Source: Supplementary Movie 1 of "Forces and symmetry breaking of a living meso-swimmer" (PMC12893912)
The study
The authors use a micropipette force sensor, a thin, hollow, L-shaped glass cantilever whose sideways deflection reports force, to measure the swimming forces of the small crustacean Artemia sp. They compare animals of different body lengths, and tethered with free swimmers, and analyse the limb movements.

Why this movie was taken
It is an example of one force measurement. An early Artemia larva (body length 520 ± 30 µm) is held by the head at the pipette tip by gentle suction, in brine. At this stage the animal swims with its secondary antennae; it also has smaller primary antennae and mandibles. The body axis is aligned with the bent end of the pipette, so that swimming force acts across the long arm. In the general protocol, undisturbed swimming is recorded, then the animal is gently released by pushing the syringe plunger and the empty pipette is filmed as a zero-force reference. Single-panel optical microscopy with a high-speed camera; no fluorescent markers. A clock in seconds is printed top left (0.00 to 1.30 s). Scale bar 500 µm.

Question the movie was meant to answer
How do the larva's appendages and body, and the pipette holding it, move over time during the recording?

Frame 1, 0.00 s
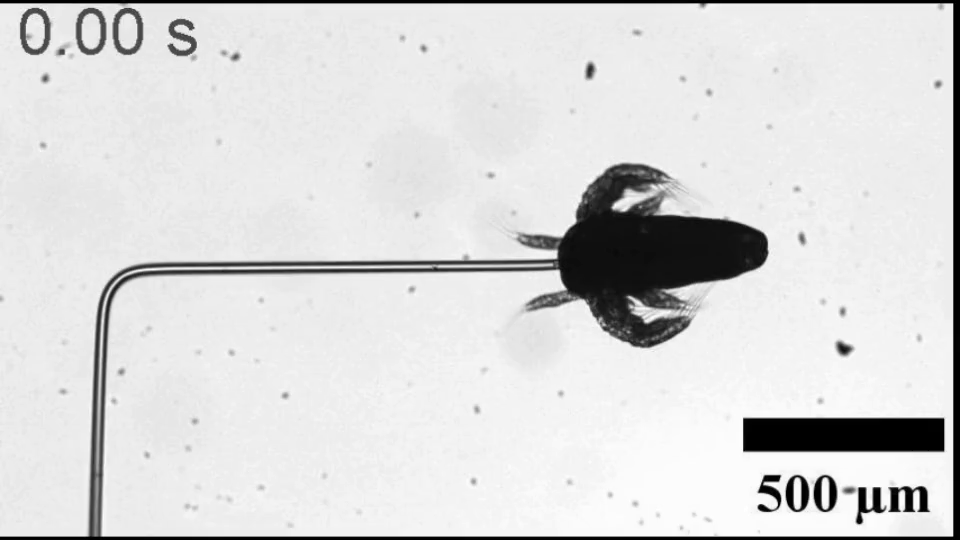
The animal is a nauplius, the early Artemia larva, which rows itself with one pair of limbs, the secondary antennae. In free larvae, muscles sweep these antennae backward with their setae spread in the power stroke, then draw them forward, more folded, in the recovery stroke. At this size viscosity still matters strongly, so net propulsion depends on the limb dragging more water backward than it pushes forward. The mandibles sit just behind and beat too, while the small primary antennae are mainly sensory.

Suction holds the head at the pipette tip, facing the bend, so forward thrust should push the pipette headward and deflect its long arm. The arm's motion will thus report force through each stroke, filtered by the pipette's own stiffness and damping.

Here both secondary antennae are swept back together, arched around the flanks with their setae trailing tailward, and the mandibles lie in the space between them and the trunk. The primary antennae point forward on either side of the pipette. This posture fits the end of a power stroke or the start of recovery, but one frame cannot give direction. The trunk is opaque, probably from remaining yolk. Without the zero-force reference, the pipette's position cannot yet be read as force.

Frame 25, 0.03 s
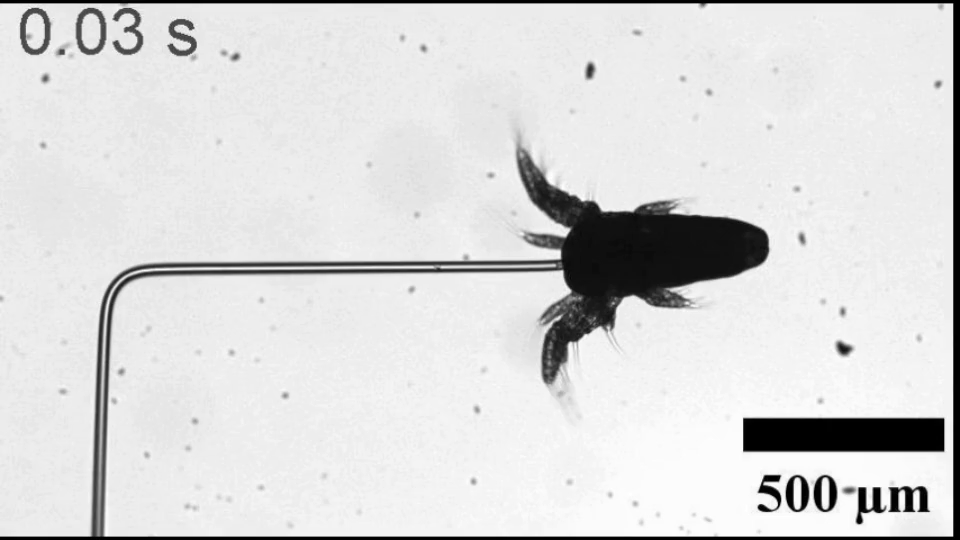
The larva carries out a recovery stroke, which settles the direction left open at 0.00 s. Both secondary antennae swing forward almost together in about 0.03 s, ending splayed outward and ahead of their bases. The bases rotate first while the outer segments stay curled tailward, then each limb straightens. The setae trail behind the tips in narrow tufts, probably folded passively by the water, which would cut the limb's drag on the way forward.

The mandibles move the other way, most clearly on one flank, where the mandible folds back against the trunk. This suggests the limb pairs beat out of phase, perhaps keeping them clear of each other.

The head and pipette shift tailward by roughly 10 µm, mostly as the limbs swing outward. That fits the reaction to limbs pushing water forward, though elastic return from earlier thrust could contribute. Without the zero-force reference, this shows a change in load, not whether net force has reversed.

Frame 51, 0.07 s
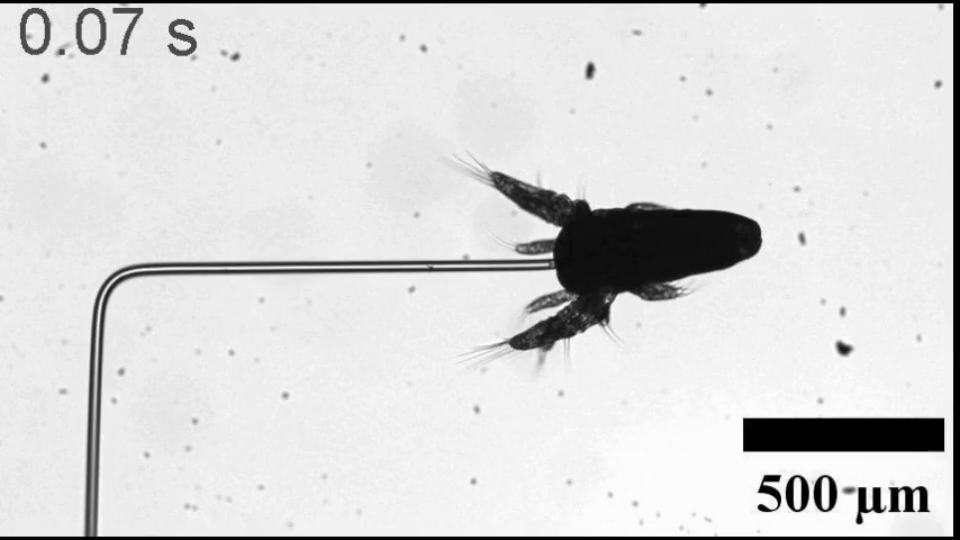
The larva finishes its recovery stroke and appears to begin the next power stroke. Both secondary antennae straighten and swing forward until about 0.06 s, slowing at the end with their tips well ahead of the head. By 0.07 s they have just started to open outward and backward. Their tip setae, which had trailed tailward, come into line with the limbs by about 0.05 s and separate as the swing slows, before any clear backward sweep. Fading drag probably lets them spring straight first; joint or muscle control could contribute. They are then already extended when the limbs reverse.

The head and pipette hold nearly still until about 0.05 s, then move headward by roughly 15 µm. This begins as the antennae slow, before any clear backward sweep, so the first part is probably elastic return as recovery drag fades, with new thrust adding to it.

One mandible folds still closer to the trunk while its partner hardly moves, so the two are not exact mirror images here.

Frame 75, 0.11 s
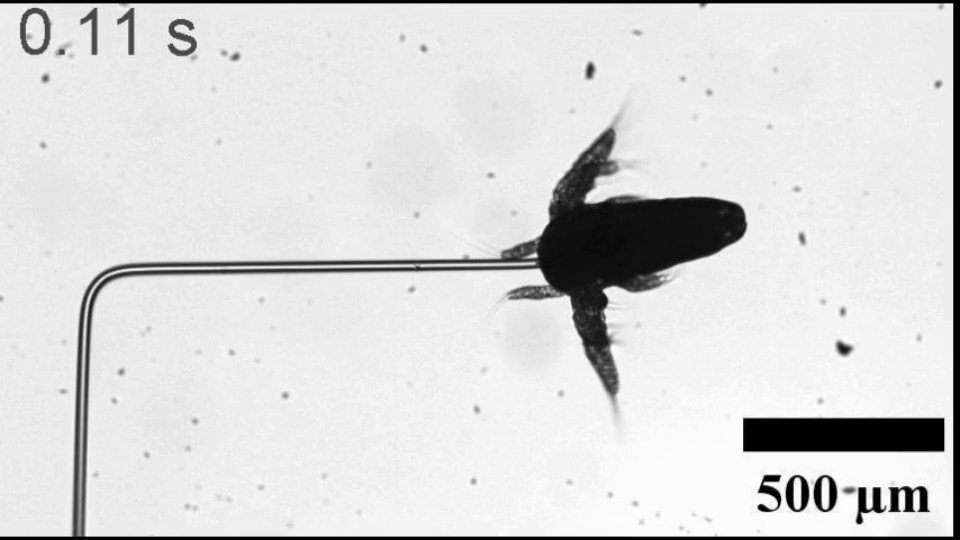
The larva is now well into its power stroke. Both secondary antennae sweep from ahead of the head to past a right angle with the trunk in about 0.04 s, starting slowly and then speeding up. The long tip setae lag at first, then extend outward along each limb, probably increasing the area that pushes on the water.

The head and the pipette's long arm move steadily headward by about 35 µm throughout the sweep. Unlike the first headward shift at 0.06–0.07 s, this is best explained by thrust from the antennae. Its absolute size still needs the zero-force reference.

The stroke is uneven: one antenna leads, and the tail swings a few degrees toward that flank. Stronger backward push on that side would turn the body this way about its held head, though the suction hold could shape the turn. Both mandibles stay folded back against the trunk, so they have not yet joined the sweep or begun an obvious counter-stroke.

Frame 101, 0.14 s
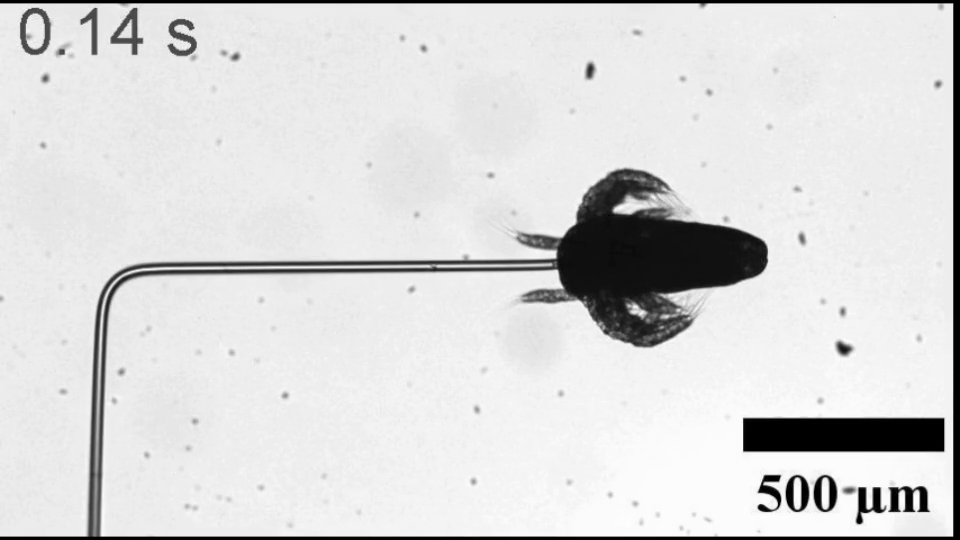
The larva finishes its power stroke, and thrust fades before the limbs stop. Both secondary antennae sweep back fast until about 0.12 s, then slow and curl beside the flanks, with their setae trailing tailward and inward. Folded like this, they should push less water backward.

The head and pipette stay near their most headward position at 0.11 s, then move tailward by about 40 µm, beginning during the late sweep. This early part is probably elastic return of the bent pipette as thrust falls.

The lagging antenna catches up as the tail swings back into line with the pipette, supporting uneven pushing as the cause of the earlier turn, though the suction hold may also help restore alignment.

By 0.14 s the antenna that led has begun moving forward again, so recovery drag may add to the last tailward shift. The clearer mandible seems to open from the trunk, opposite to the antennae. The posture resembles 0.00 s, suggesting a beat of roughly 0.14 s, about 7 per second.

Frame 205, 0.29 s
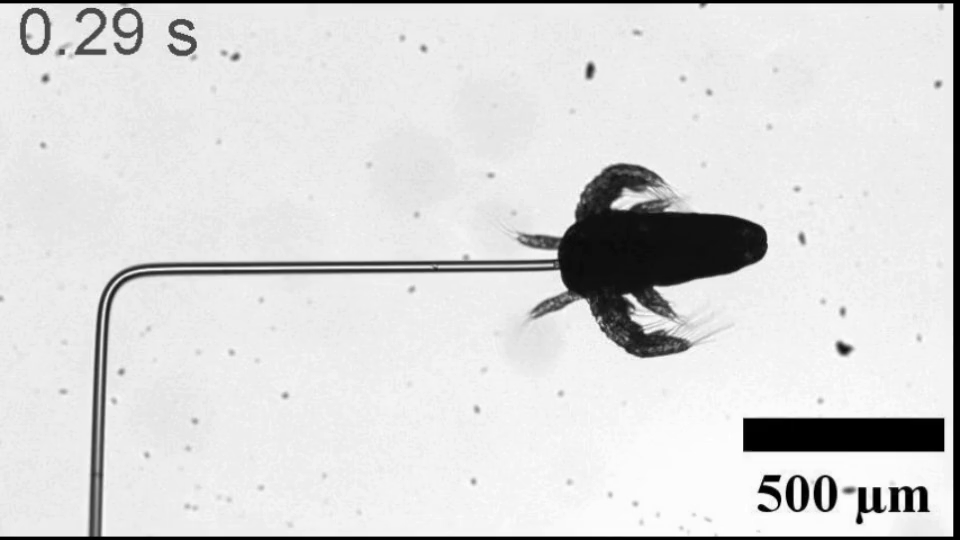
The larva completes one more full beat and starts the next recovery. The secondary antennae swing forward until about 0.21 s, turn around by about 0.22 s, sweep past right angles to the trunk by 0.24–0.25 s and fold tailward by 0.27 s. At 0.29 s they are opening again, slightly further than at 0.14 s, which supports a steady rhythm of about 7 beats per second.

The head and pipette drift a further 8 µm or so tailward early in recovery, then move nearly 50 µm headward by mid power stroke and return, so the thrust pulses look similar from beat to beat.

The antennae reverse unevenly: one reaches almost along the pipette and is already opening out while its partner still moves forward. The tail swings about 10° toward the first antenna's flank during recovery, then realigns late in the power stroke. Uneven backward push alone cannot explain a turn that starts in recovery; greater recovery drag on the more outstretched partner probably contributes.

The clearer mandible folds in and reopens once, supporting out-of-phase beating. Its partner on the other flank stands well open by 0.29 s, wider than before, so both mandibles beat.

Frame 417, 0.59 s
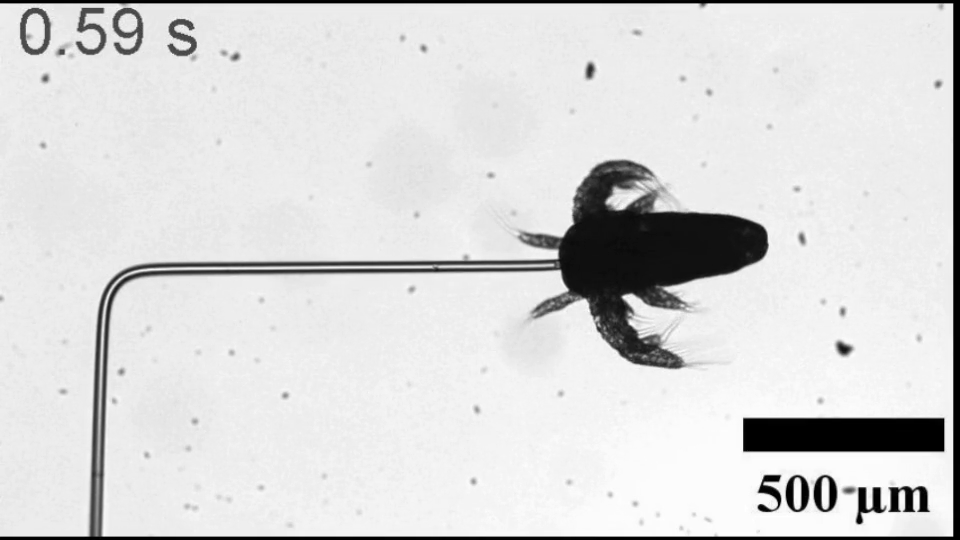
The larva keeps the same swimming rhythm, with no visible sign of fatigue. About two beats fit into this interval, and at 0.59 s the antennae are just slightly further into recovery than at 0.29 s, so the rhythm holds near 7 per second. In each beat thrust moves the head and pipette about 50 µm headward, by 0.40 and 0.54 s, before they return.

The left–right asymmetry also repeats, with the same antenna leading into the power stroke. The tail swings about 15° toward its flank during recovery, while the partner is more outstretched, and stays there as the leader pulls back. It realigns by 0.56 s as the lagging limb completes its sweep. This order supports unequal drag in both half-strokes as the cause, though the grip may contribute.

Individual strokes still vary. In the first of these beats (0.36–0.40 s) the lagging antenna starts its power stroke with a hooked tip and its setae fanned out, yet the pipette's excursion is no smaller. The clearer mandible stays partly open through that beat, and folds in the next. Limb shape can therefore change from beat to beat without upsetting the rhythm.

The primary antenna on the lagging side lies closer to the pipette during the power stroke and splays again at 0.59 s, probably moved partly by water drag; its own muscles could also act.

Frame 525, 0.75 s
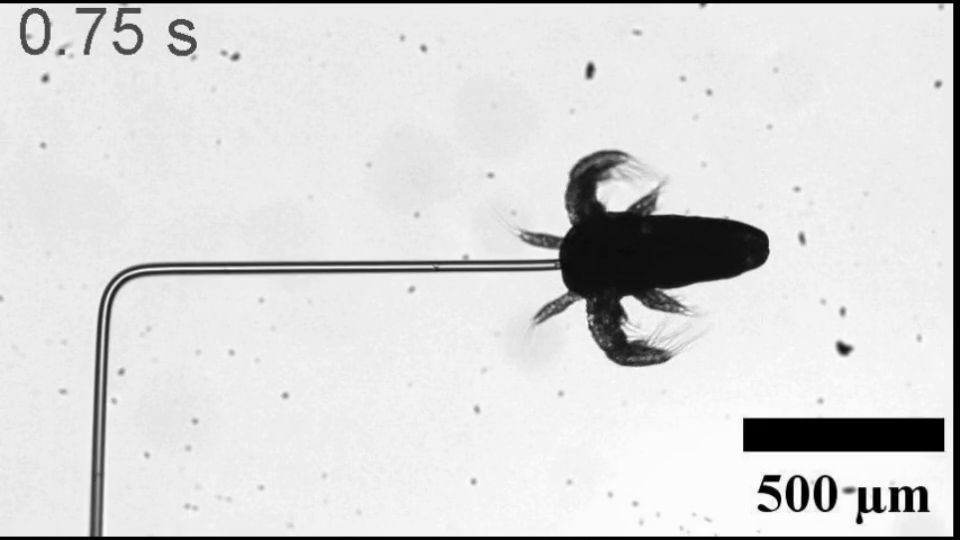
The larva completes one more beat in the same gait. At 0.75 s both secondary antennae are only slightly further into recovery than at 0.59 s, so the rhythm stays near 7 per second. The head and pipette again move about 50 µm headward by 0.70 s and have mostly returned by 0.73 s, so peak thrust shows no clear decline.

Recovery and power strokes take broadly similar times, so limb shape probably matters to the net thrust. The leading antenna moves forward bent, its tip trailing, and sweeps back straight with its long setae held out in line with the limb; any fan they form may be seen edge-on. Its partner is already straight and outstretched at 0.62 s, when the tail stands about 15° toward the leader's flank. This strengthens the case for unequal recovery drag; the tail realigns by 0.72 s.

The clearer mandible is wide open as recovery starts, folds back as the antennae come forward and is open again by 0.75 s. Its backward push might offset a little recovery drag.

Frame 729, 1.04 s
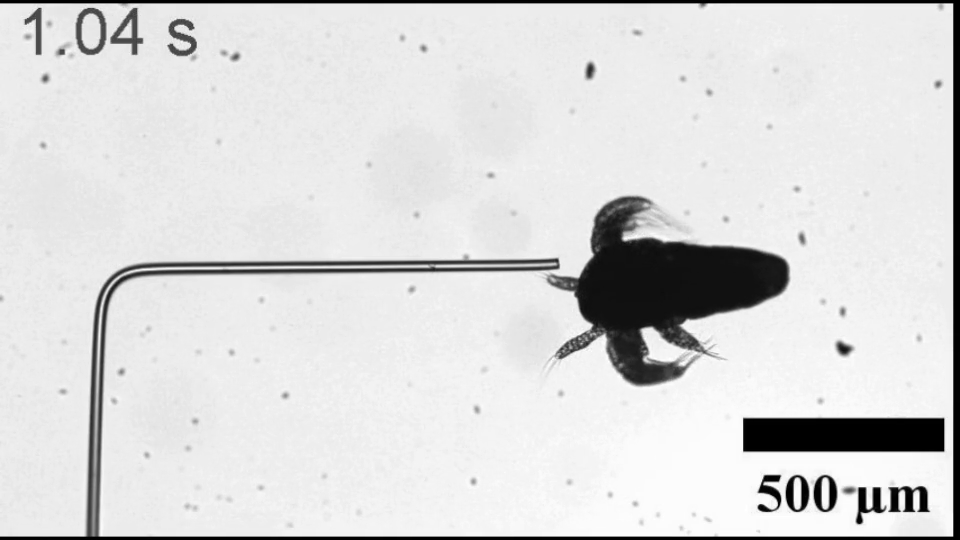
The larva makes one more tethered beat, then comes free of the pipette and keeps rowing. That last power stroke moves the pipette about 50 µm headward by 0.84 s, as large as any before, so release does not follow a failing stroke. The head still touches the tip at 0.92 s but stands about 25 µm behind it by 0.93 s, as both secondary antennae swing forward. Fluid gently expelled by the plunger probably frees it, with recovery drag helping to carry it backward.

As the load comes off, the pipette settles within about 0.02 s, without visible ringing, roughly 10 µm headward of its 0.75 s position. The larva had therefore been pushing it tailward at that moment: net force does reverse in recovery.

The next power stroke drives the free larva headward into the tip. By 0.99 s the pipette has moved nearly 30 µm headward, a collision rather than a tethered force reading. The trunk turns to about 25° toward the leading antenna's flank, well beyond the 13–16° reached while held, so the grip had limited the turning. It swings most of the way back by 1.02 s. At 1.04 s the head lies about 50 µm clear and has shifted sideways.

The beat stays near 7 per second, so its rhythm does not depend on the grip.

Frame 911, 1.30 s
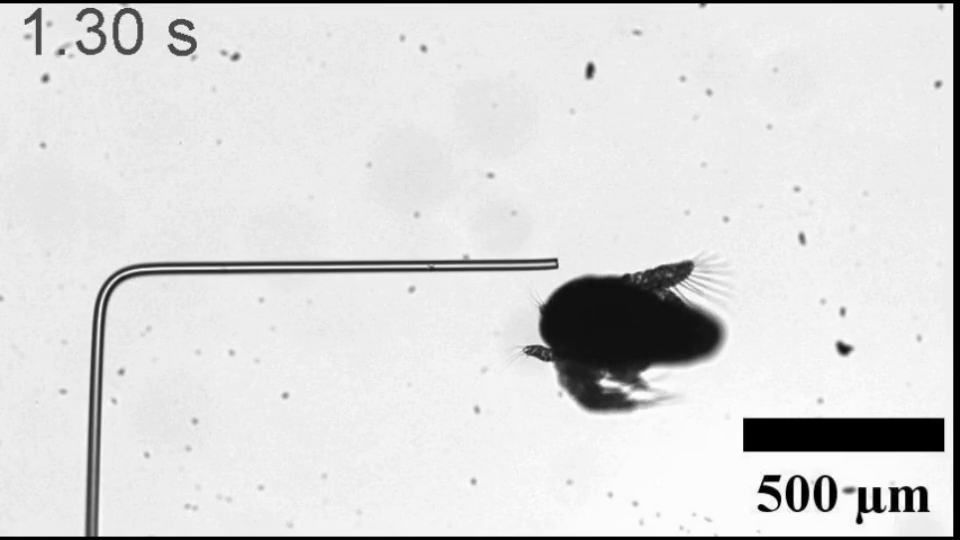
The free larva rocks back and forth along its own axis with each beat and makes little headway. The recovery under way at 1.04 s carries its head back about 145 µm further by 1.10 s, and the power stroke brings it about 190 µm headward by 1.16 s. The next recovery backs it up by about 145 µm by 1.24 s, and the next power stroke advances it about 180 µm by 1.30 s. Since the end of the previous power stroke at 0.99 s it has gained only about 10 µm headward, while drifting sideways by about 100 µm toward the lagging antenna's flank. Backing in every recovery fits recovery drag reversing the net force; copepod nauplii also move backward in recovery [PMC3480368]. Outflow from the pipette could have enlarged the first retreat.

The rhythm stays near 7 per second and the same antenna leads without the grip, so the asymmetry is probably the larva's own.

The larva also rolls and pitches: its trunk looks shorter, its tail blurs out of focus, and one primary antenna nearly disappears behind the head, so distances are projections. In this new view the leading antenna's setae fan out widely during the power stroke, and it starts the next recovery straighter than it did while held, perhaps because of the viewing angle.

The empty pipette stays within about 1 µm, supplying the zero-force reference. Against it, the tethered larva had pushed the arm 12–19 µm tailward in each recovery and 33–37 µm headward at peak thrust.

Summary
The nauplius rows with its secondary antennae at a steady 7 or so beats per second, and the pipette turns each stroke into a deflection. In recovery (0.00–0.06 s) the antennae swing forward, initially curled with trailing setae. In the power stroke (0.07–0.12 s) they sweep back straighter with long setae held out, so limb shape probably gives net thrust. Head and pipette move headward about 35 µm during the main sweep (0.07–0.11 s), about 50 µm over a full excursion, then return. The rhythm and peak thrust hold through the last tethered beat (0.84 s) with no sign of fatigue. One antenna consistently leads, and the tail swings sideways in every beat.

By 0.93 s the larva is free, probably released by expelled fluid. It keeps its rhythm, bumps the tip near 0.99 s, then rocks along its axis: about 145 µm back in recovery (1.16–1.24 s) and 180 µm forward by 1.30 s, while rolling, pitching and drifting sideways. From 0.99 to 1.30 s it gains only about 10 µm headward.

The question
The movie answers the question clearly for the secondary antennae and pipette, and partly for the other appendages. The antennae alternate recovery and power strokes (0.00, 0.07, 0.11, 0.14 s), repeating until release. While held, the head moves mainly along its axis with the pipette, and the trunk swings through about 12–19° around it in each beat. Against the empty pipette (1.06–1.30 s), the arm goes 12–19 µm tailward in every recovery and 33–37 µm headward at peak thrust. It spends about half of each beat on the tailward side, so the force reverses clearly, not briefly. Averaged over five full beats it sits only about 3 µm headward, so net thrust is forward but small beside its peaks, if the zero did not drift at release. In the paper's calibration movie a released pipette settles within about 5 ms, so pipette lag probably matters little at this rhythm. Both mandibles move, by amounts that vary between beats and flanks; primary antennae shift slightly. Forces in newtons need the pipette's stiffness, and depth is unseen.

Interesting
1. The same antenna leads in every beat, before and after release, and the trunk turns further (about 25°) once free. This could be a fixed bias in motor timing, an injury, or a steering bias. A larger tethered larva in another movie of the paper beats more evenly, so holding the head does not by itself force the bias. I am confident of the asymmetry, not its cause. Filming many larvae before capture, with the side scored, would test it.

2. The free larva loses most of each forward stroke during recovery. Viscous drag on the returning limbs probably dominates, since the body's Reynolds number is of order one by my estimate. A larger larva swimming with no pipette, in another movie of the paper, also slips back, by about a third of each forward stroke, and copepod nauplii do so too [PMC3480368]. I am confident of the back-slip, but pitching and pipette outflow affect its size here. Tracking untethered larvae in two views, with flow tracers and at several viscosities, would test this.

3. The clearer mandible usually folds back as the antennae come forward and opens as they finish sweeping back, but it stays half open through one beat (0.29–0.44 s), and its partner opens widely only in some beats (near 0.30 and 0.90 s). It may avoid collisions or offset recovery drag; feeding is another possibility. The variable depth argues against a strictly required role in each stroke, and the function is a guess. Ablating mandibular setae while measuring recovery force, and filming with food particles, could separate these.

